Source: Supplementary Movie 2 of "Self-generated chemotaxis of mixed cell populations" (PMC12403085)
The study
The authors combine a mathematical model with experiments on mixtures of mouse dendritic cells (DCs) and activated T cells to ask how different cell types migrate together in the chemoattractant CCL19. DCs both sense and deplete CCL19; normal T cells sense it through the receptor CCR7 but do not significantly alter it.

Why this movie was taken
It is the perturbed condition, in which the T cells lack CCR7 and cannot sense CCL19; the DCs are not CCR7-deficient. The on-screen label gives DCs in blue and CCR7 KO T cells in red. DCs were derived from LifeAct-GFP Hoxb8 progenitors and matured with LPS; the knockout T cells came from mouse spleen and were stained with TAMRA. By the methods, a straight microfluidic channel is first filled uniformly with CCL19, then the cell mixture is added at one end. Wide-field fluorescence, 10× objective, one image every 30 s; recordings lasted 4 to 6 h, but the span shown here is not stated. The file opens with a title card; no clock or scale bar is confirmed.

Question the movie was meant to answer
How do DCs and T cells that cannot sense CCL19 move and distribute along the channel over time, relative to each other?

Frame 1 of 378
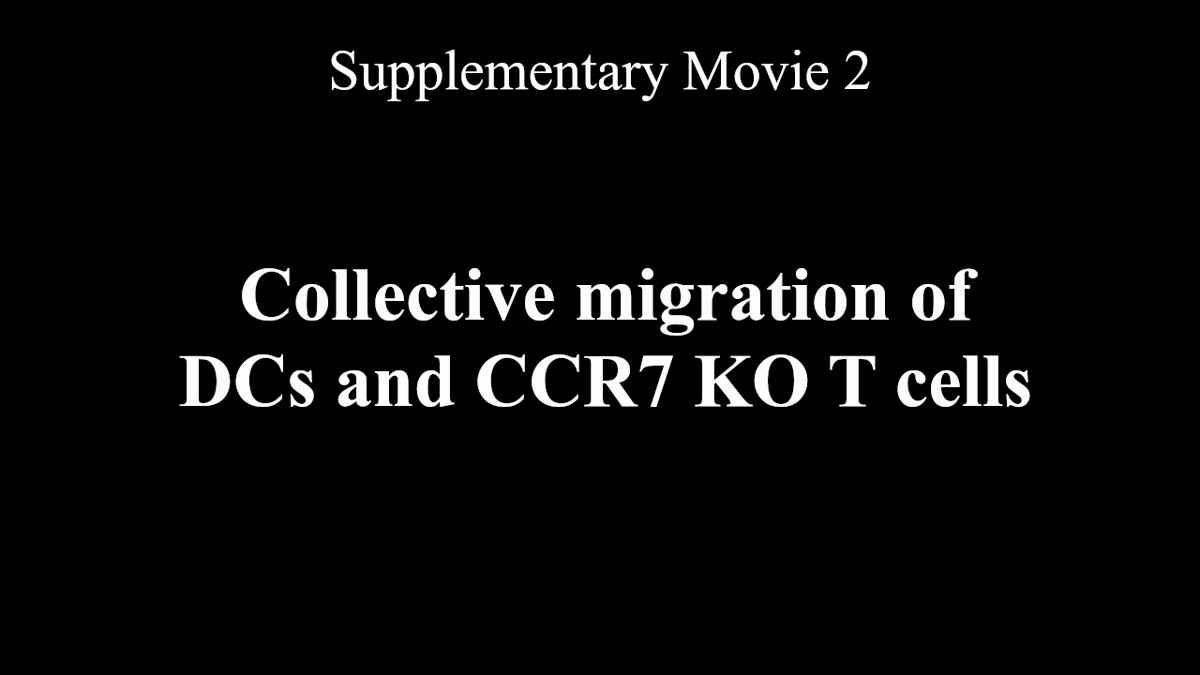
Mature dendritic cells and activated T cells both crawl by amoeboid motility, with actin flow driving the cell body forward, and both normally use CCR7, a G-protein-coupled receptor, to read CCL19. Dendritic cells also deplete the chemokine they sense, probably in large part by taking it up with the receptor. In a channel filled uniformly with CCL19 there is no direction to follow at first. A dense group of dendritic cells entering at one end should eat a hole in the CCL19 field, leaving a gradient that rises into the untouched channel ahead and moves forward with the group. Normal T cells barely alter CCL19 but can read this gradient, so they can follow a cue that the dendritic cells make.

Here the T cells lack CCR7. They should still be able to crawl, but blind to CCL19, so the experiment separates guidance by the chemokine from passive effects such as random wandering, crowding or being pushed by dendritic cells. If guidance matters, the dendritic cells should advance as a front while the T cells lag and spread without direction.

This opening frame is only a title card naming dendritic cells and CCR7 KO T cells; no cells are visible, so their starting distribution cannot yet be judged.

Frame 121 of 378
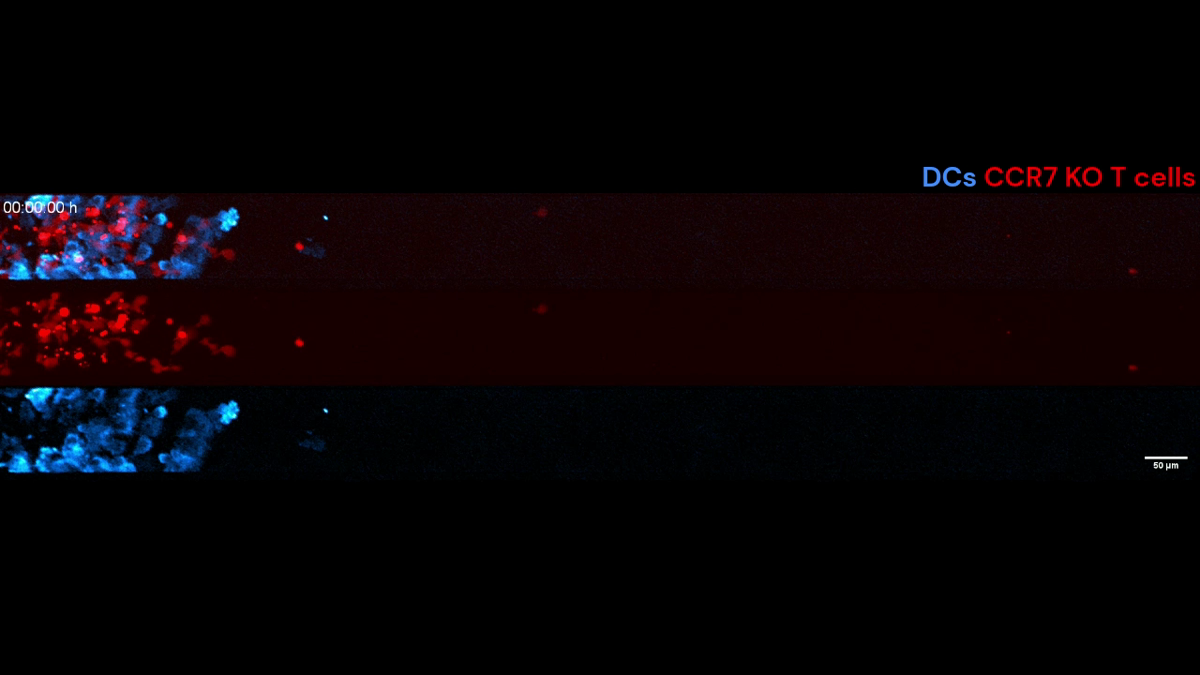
The two populations start the experiment mixed and packed together at the loading end: at clock zero, dendritic cells and CCR7 KO T cells fill roughly the first 250–300 µm of the channel, shown merged and then separately. The knockout T cells lie among the dendritic cells and reach almost as far forward, so any later separation should come from how the cells move, not from a sorted start.

LifeAct marks F-actin, and one lobed dendritic cell at the leading edge is especially bright, which fits active protrusion, though a single image cannot show movement. Many T cells look elongated, as crawling lymphocytes do; the small bright TAMRA spots are probably rounded or dying cells or fragments.

The dense dendritic cells are presumably beginning to deplete CCL19 here, leaving the nearly empty channel ahead rich in it. A few T cells already sit far ahead, probably carried there during loading, so they are not evidence of guidance.

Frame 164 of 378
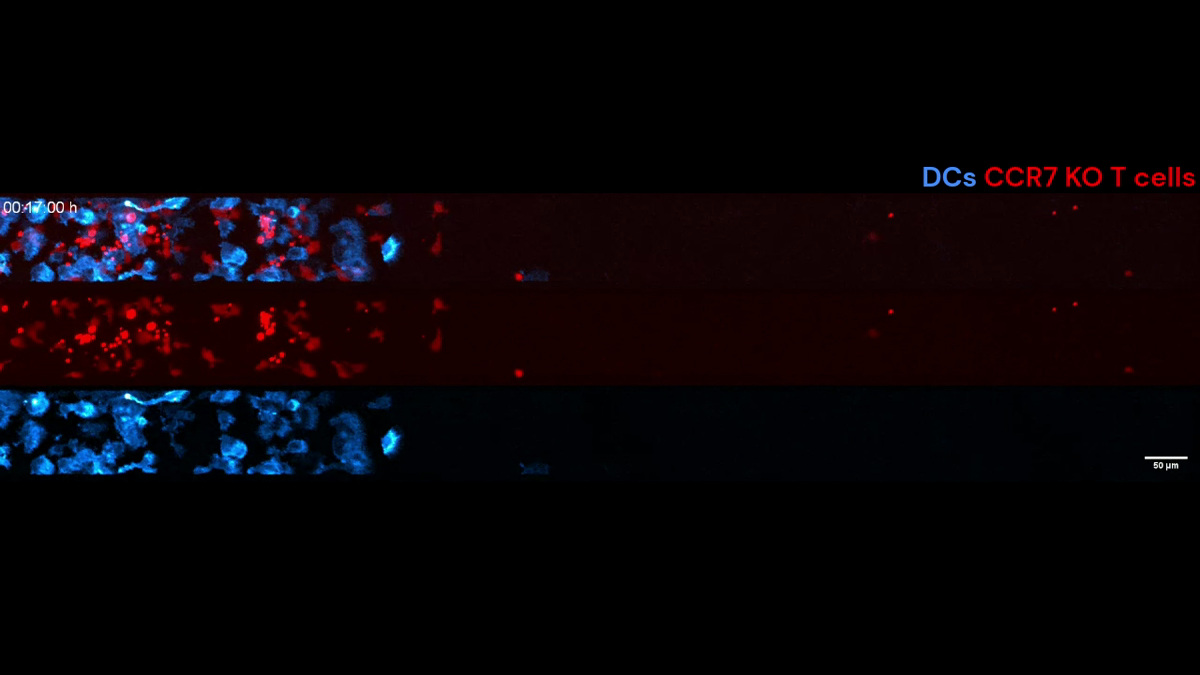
The dendritic cells are breaking out of the packed mass and advancing. The bright LifeAct-positive leader gains about 190 µm in 17 min, roughly 11 µm/min, keeps changing shape and pulls followers along as gaps open behind it. This fits chemotaxis up a gradient made by their own CCL19 depletion, although CCL19 itself is not visible.

The CCR7 KO T cells have not yet been left behind. Elongated, shape-changing T cells loosen with the group, and a few lie about 50 µm beyond the leader, so the expected lag is not visible so far. They need no CCL19 sensing to crawl, and starting at the edge of a crowd favours outward spread into empty channel. Isolated cells are fast too: a dim T cell far ahead covers almost 400 µm at over 20 µm/min, and a dim dendritic cell with a rounded TAMRA body at its rear, probably stuck or engulfed, makes about 15 µm/min. Small particles shoot ahead at over 100 µm/min, so flow carries loose material, but another T cell farther along stays put, so flow does not sweep every cell. Early forward movement is therefore weak evidence of CCL19 guidance.

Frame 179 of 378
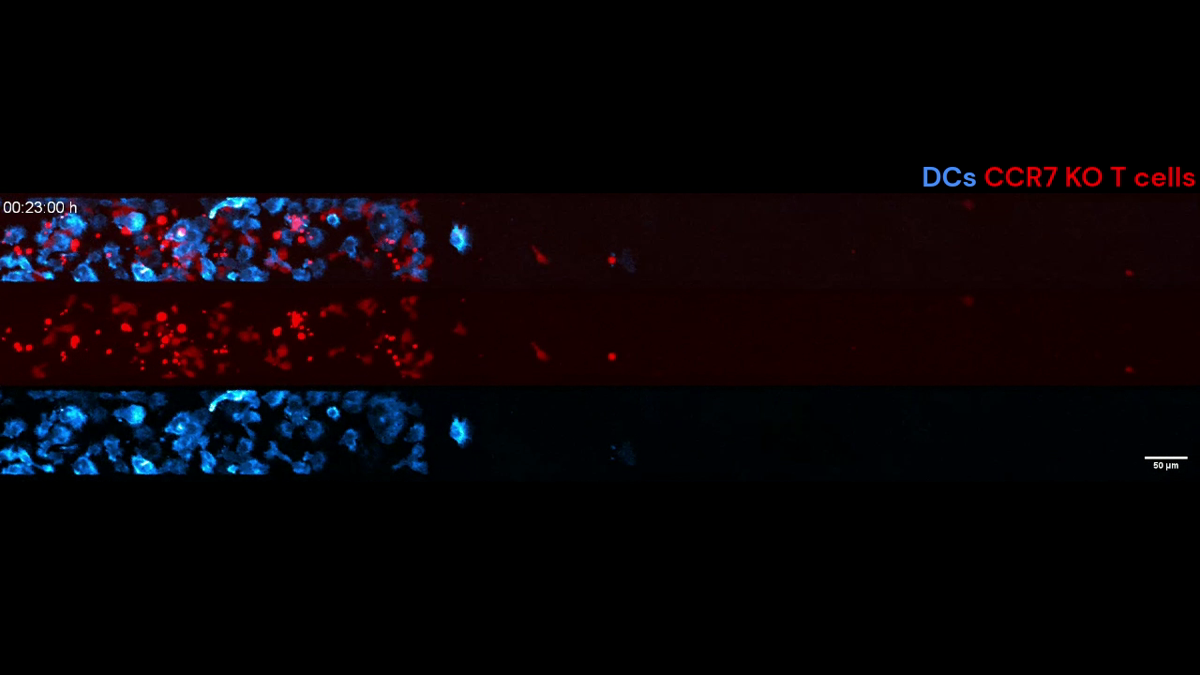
The dendritic cells keep advancing as a compact front. Their bright LifeAct-positive leader covers about 80 µm in 6 min, roughly 13 µm/min at a steady pace, and pulls slightly clear, while followers from the loading end fill the gaps noted earlier. Within the pack, a stretched cell along the wall moves forward with F-actin concentrated in a bulb at its rear, probably a contracting uropod.

The CCR7 KO T cells still keep up, many at the very front. One changes shape and runs about 120 µm farther up the channel, whereas its neighbour stalls and is caught by the front, variability that fits unguided crawling. The isolated dim dendritic cell and the distant T cell both travel at about 18–20 µm/min. The dendritic cell reshapes with its TAMRA body always at the rear, and the T cell veers from mid-channel to the side wall, so both probably crawl rather than drift. Rounded TAMRA bodies in the pack creep forward at several µm/min, probably carried or pushed by dendritic cells. A small loose particle ahead slows from about 120 to 40 µm/min, so the residual flow is uneven. Guided dendritic cells should separate from blind T cells as the T cells' headings wander.

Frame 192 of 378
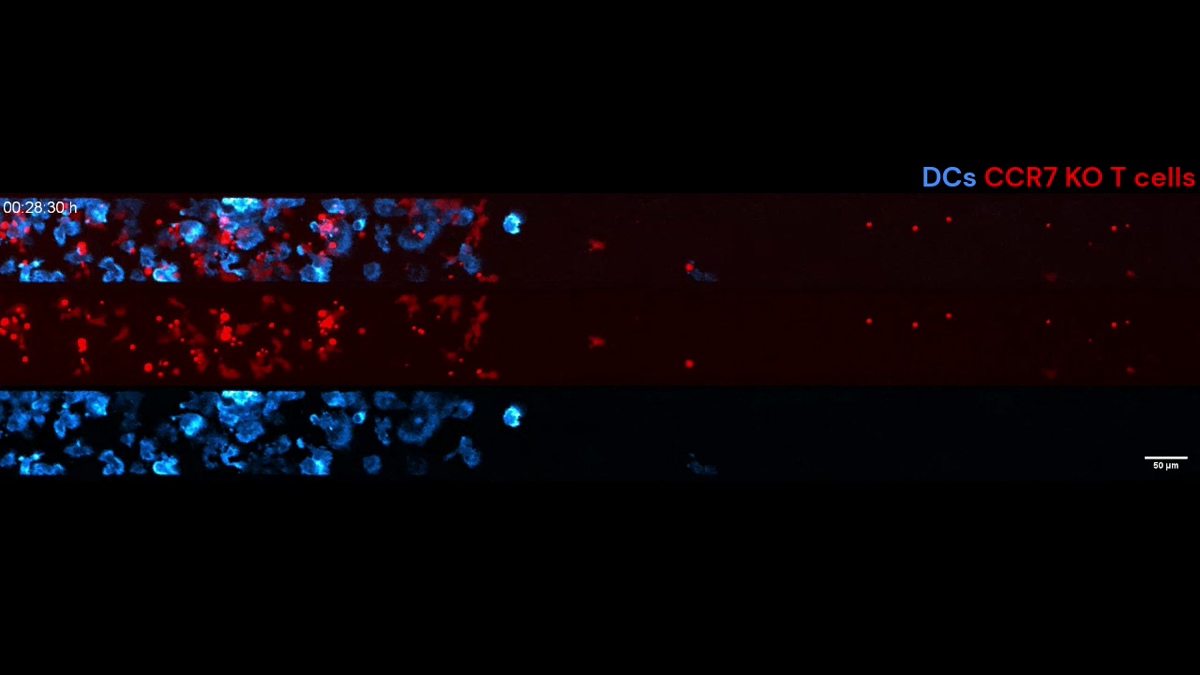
The dendritic cells now migrate as a stream. The LifeAct-bright leader covers about 60 µm in 5.5 min (11 µm/min), and a follower deep in the pack, with a body trailed by a narrow tail that is probably its uropod, makes about 12–13 µm/min. Not all keep that pace: those nearest the loading end move more slowly, roughly 6 µm/min. Faster cells toward the front fit a cue that is strongest there, though crowding at the rear could do the same.

The CCR7 KO T cells still have not fallen behind: elongated ones crowd the pack's leading edge, and a shape-changing scout ahead also moves at roughly 12 µm/min, leaving the wall for mid-channel. They therefore advance without CCR7, perhaps through outward spread, crowding or drag.

Loose material still streams: a new wave of small TAMRA particles shoots ahead at over 100 µm/min. Yet one far T cell does not move, and a large rounded body in the pack stalls while dendritic cells pass it, so flow does not carry everything and the T cells' own crawling contributes.

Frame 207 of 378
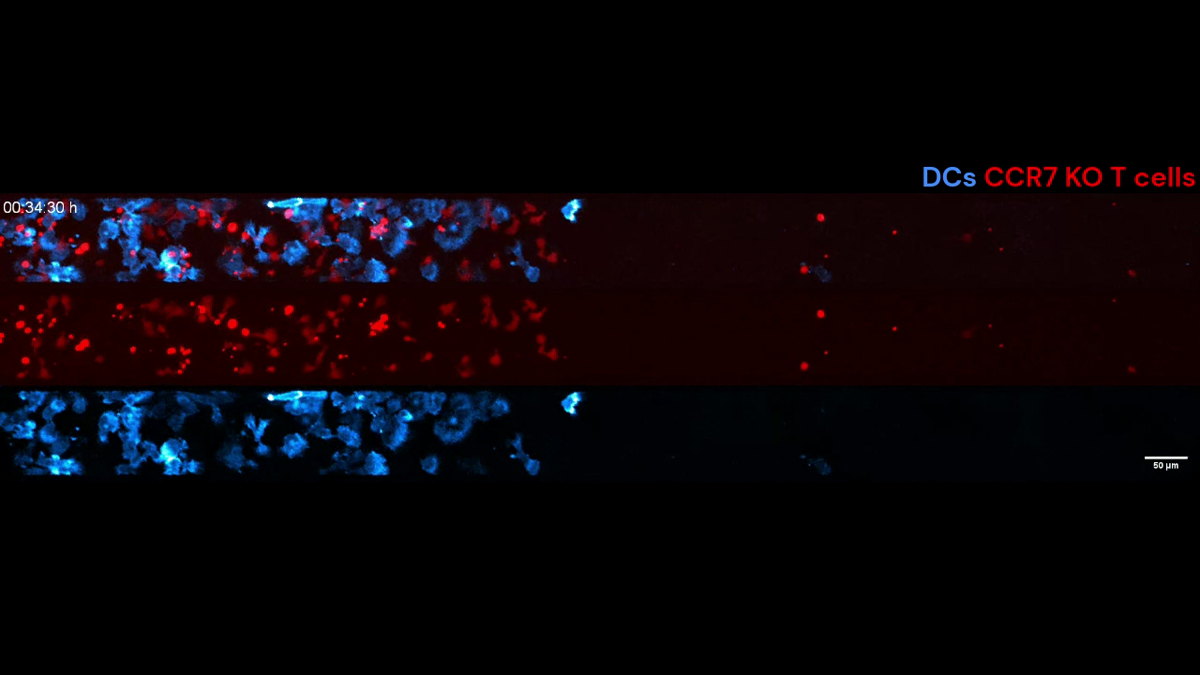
The dendritic cells keep a persistent heading, while isolated CCR7 KO T cells now show clearly that they lack one. The LifeAct-bright leader covers about 70 µm in 6 min (roughly 12 µm/min), and inside the pack a stretched cell along the wall advances at a similar pace with its F-actin-rich bulb trailing, supporting the uropod reading.

The T-cell scout stalls, turns back along the wall and is apparently absorbed by the front. Farther ahead, the dim T cell that had run up the channel turns round at about 30 min and comes back roughly 100 µm toward the pack at about 20 µm/min, while small particles still stream forward, so it is crawling actively and not being carried. Yet T cells at the pack's edge advance with it, perhaps because crowding biases their spread.

The isolated dim dendritic cell moves the other way at over 20 µm/min, elongated along the wall with its TAMRA body trailing. A T cell moving at the same speed against the particles shows that crawling alone can account for this pace, so the dendritic cell is probably crawling too. Within the pack, a dendritic cell stalls with F-actin brightening around rounded TAMRA bodies, possibly engulfing dying T cells.

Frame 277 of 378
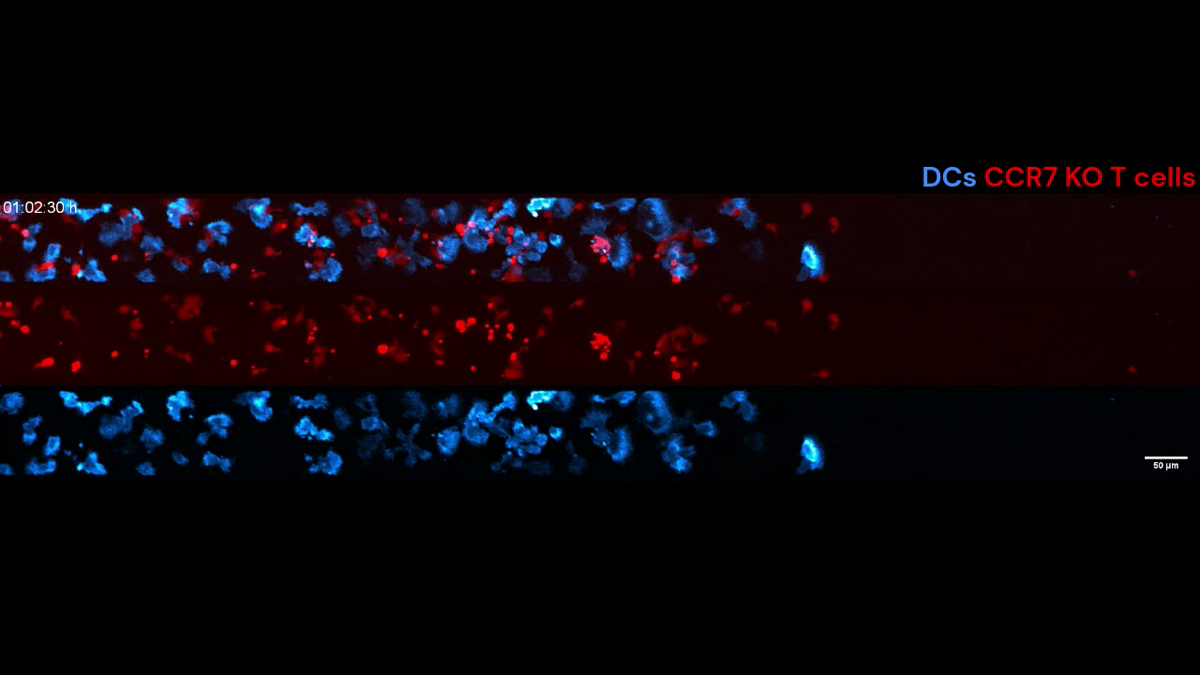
The dendritic cells are stretching from a dense pack into a looser, directed stream. Their front advances about 250 µm in 28 min (9 µm/min), while those toward the loading end move at only about 4–6 µm/min and spread apart. The LifeAct-bright leader averages 10 µm/min, slows to about 3–6 µm/min near 47–53 min as it becomes compact and crosses the channel, then regains 10–15 µm/min on the same heading, which suggests a persistent forward cue.

The CCR7 KO T cells crawl just as vigorously but without a stable heading. The dim T cell that turned back keeps going, about 280 µm in 14 min, until it meets the front near 48 min, moving down any CCL19 gradient that rises ahead of the group. On the way it touches the isolated dendritic cell at about 38–40 min; that cell pauses and leaves the wall, then resumes up the channel at about 17 µm/min. Another T cell runs about 100 µm past the leader by 55 min, turns back some 40 µm and then gains little ground, so the leader nearly catches it.

Several T cells still sit at the front, but the bulk has begun to lag: their midpoint slips from about 30–40 µm ahead of the dendritic cells' to about 55 µm behind by an hour. A cluster of TAMRA bodies moves with a dendritic cell at 9 µm/min throughout, supporting attachment or engulfment.

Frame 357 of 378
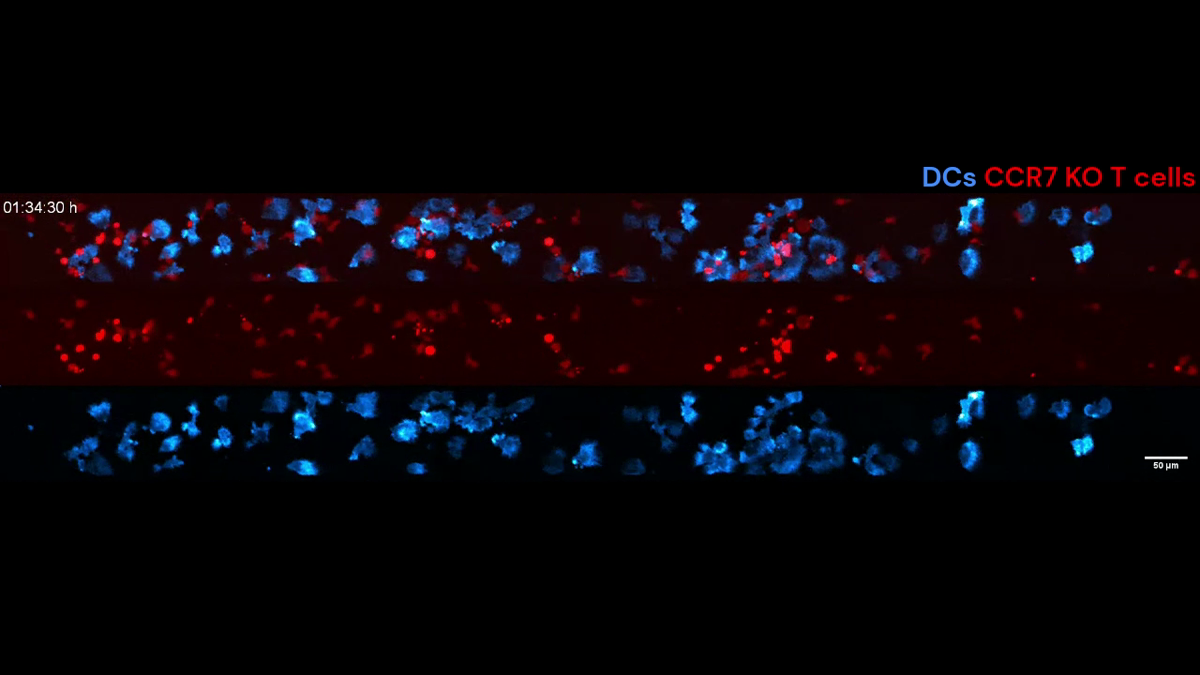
The dendritic cells keep heading up the channel while their stream breaks into a fast vanguard and a slower, crowded middle. The leading edge gains about 330 µm in 32 min (10 µm/min), whereas cells near the loading end make only about 4 µm/min. In other self-generated gradients only the foremost cells meet enough attractant to steer (PMC4794234), which could explain this. A dendritic cell carrying the TAMRA cluster slows to about 6–7 µm/min; others gather around it, perhaps because cargo or contacts impede migration.

The CCR7 KO T cells now lag as a population, though not at every position. Their midpoint falls roughly 100 µm or more behind that of the dendritic cells, and near the loading end they thin far less than the dendritic cells do, as expected if they disperse without a heading. Just ahead of the front, T cells stall or turn back near 67–72 min. Yet from about 87 min a shape-changing T cell with a rounded TAMRA body at its rear outruns the leading dendritic cells at about 20 µm/min. A second joins it, they dislodge the T cell that had stayed put until now, and they finish roughly 90 µm beyond the front. They are crawling, so a few fast T cells can lead without CCR7.

One T cell rounds up and stays put for the last 15 min as dendritic cells close around it, perhaps dying or preparing to divide.

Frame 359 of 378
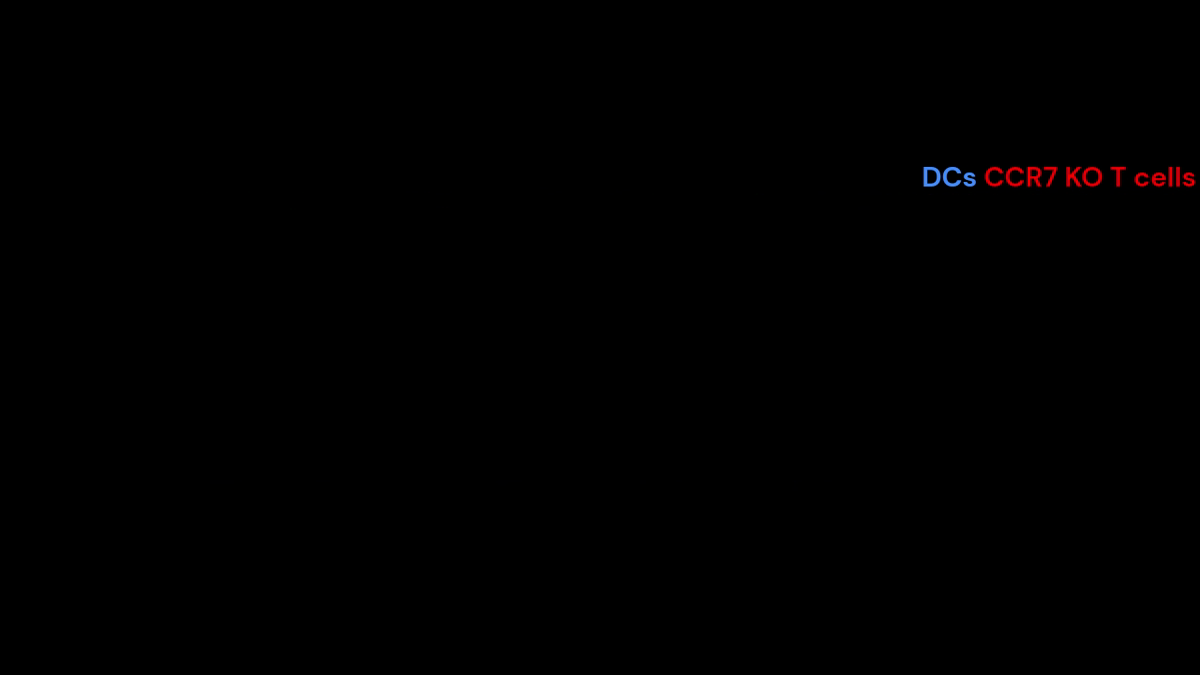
The cells did nothing new here: the recording ends at 01:34:30 and the channel then goes blank with only the label left. The disappearance of both populations at once, T cells and dendritic cells alike, is the end of the footage, not death, detachment or exit from the channel.

The last visible state therefore stands as the outcome over about an hour and a half. Dendritic cells had kept a persistent heading and stretched along most of the imaged channel, as expected if they follow a CCL19 gradient of their own making. CCR7 KO T cells were spread along the same stretch, a few of them even beyond the foremost dendritic cells, but their bulk lay roughly 100 µm or more nearer the loading end. Loss of CCR7 thus did not stop T cells from crawling or spreading; it fits a loss of shared heading, which lets the populations drift apart slowly. How much guidance they lost can be judged only against CCR7-competent T cells, which do not appear here.

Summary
Dendritic cells sense and deplete CCL19, so a dense group can create a gradient that rises ahead of it and moves with it. T cells without CCR7 can crawl but should not read that gradient. Both populations began mixed at the loading end (clock zero). By 17 min the dendritic cells were breaking out of the pack, and their front then advanced at about 9–13 µm/min. The LifeAct-bright leader kept its heading despite slowing at about 47–53 min. By 94.5 min the stream stretched along most of the imaged channel, with cells near the loading end moving at only about 4 µm/min.

Knockout T cells crawled as fast or faster, up to about 20 µm/min, but without a stable heading: several ran ahead of the front, then stalled or turned back. For about 50 min they spread at least as far as the dendritic cells; after that their bulk fell behind, although a few still led at the end. Small particles racing ahead show residual flow, but one T cell stayed put until about 91 min and another crawled back against the particles, so flow does not explain the cells' movement. CCL19 itself was never visible, so the gradient is inferred.

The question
Dendritic cells advanced persistently up the channel. CCR7 KO T cells overlapped them throughout but separated slowly in bulk. The T-cell midpoint lay about 10–45 µm ahead of the dendritic-cell midpoint until roughly 45 min, about 55 µm behind at an hour and roughly 100 µm or more behind in the last quarter hour. The clearest sign of missing guidance is single cells: one T cell ran to about 1.2 mm, turned at 30 min and came back some 380 µm to the front (frames 195–241), while dendritic leaders held their heading. There was no clean split, since T cells lie beyond the leader at frames 164, 277 and 357. In the paper's companion movie with CCR7-competent T cells, the T cells concentrate around and ahead of the dendritic front, and their midpoint lead grows from about 150 to about 340 µm in 93 min. That contrast supports CCR7 guidance, but those T cells were more numerous and already far ahead at the start, so the comparison is not matched.

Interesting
1. Knockout T cells advance with the front for most of an hour and sometimes lead it. Outward spread of fast, persistent crawlers from a crowd could suffice; contacts with dendritic cells or another cue are alternatives. The overlap is clear but its cause is not. In human cells, even CCR7-competent T cells respond to a CCL19 gradient largely with a biased random walk (PMC8033042), so a slow bulk separation is plausible. Test knockout T cells alone at matched density, with flow blocked and inert beads as tracers, then with other chemokine receptors inhibited.

2. Rounded TAMRA bodies travel with dendritic cells, and one cluster-bearing cell slowed from about 9 to 6–7 µm/min. The dendritic cells may be engulfing dying T cells, and the cargo or the contacts with neighbours may slow them. Yet an isolated dendritic cell with one body at its rear was the fastest seen, about 17–22 µm/min, and a leading T cell also trailed a body, so a small load need not slow a cell and some bodies are only attached. Joint travel is fairly certain, engulfment only moderately so and the slowing effect is tentative. Test with confocal imaging, a death marker and a pH-sensitive dye, comparing speeds with and without cargo.

3. Dendritic cells move fastest at the front, about 10–12 µm/min, and slowest near the loading end, about 4 µm/min. In Dictyostelium a self-made gradient steers only the leading cells, because they leave too little attractant for those behind (PMC4794234). The same could hold here, or crowding and cargo could slow the rear. The speed difference is clear, its cause is not. Test with a CCL19 reporter and by adding fresh CCL19 behind the front.

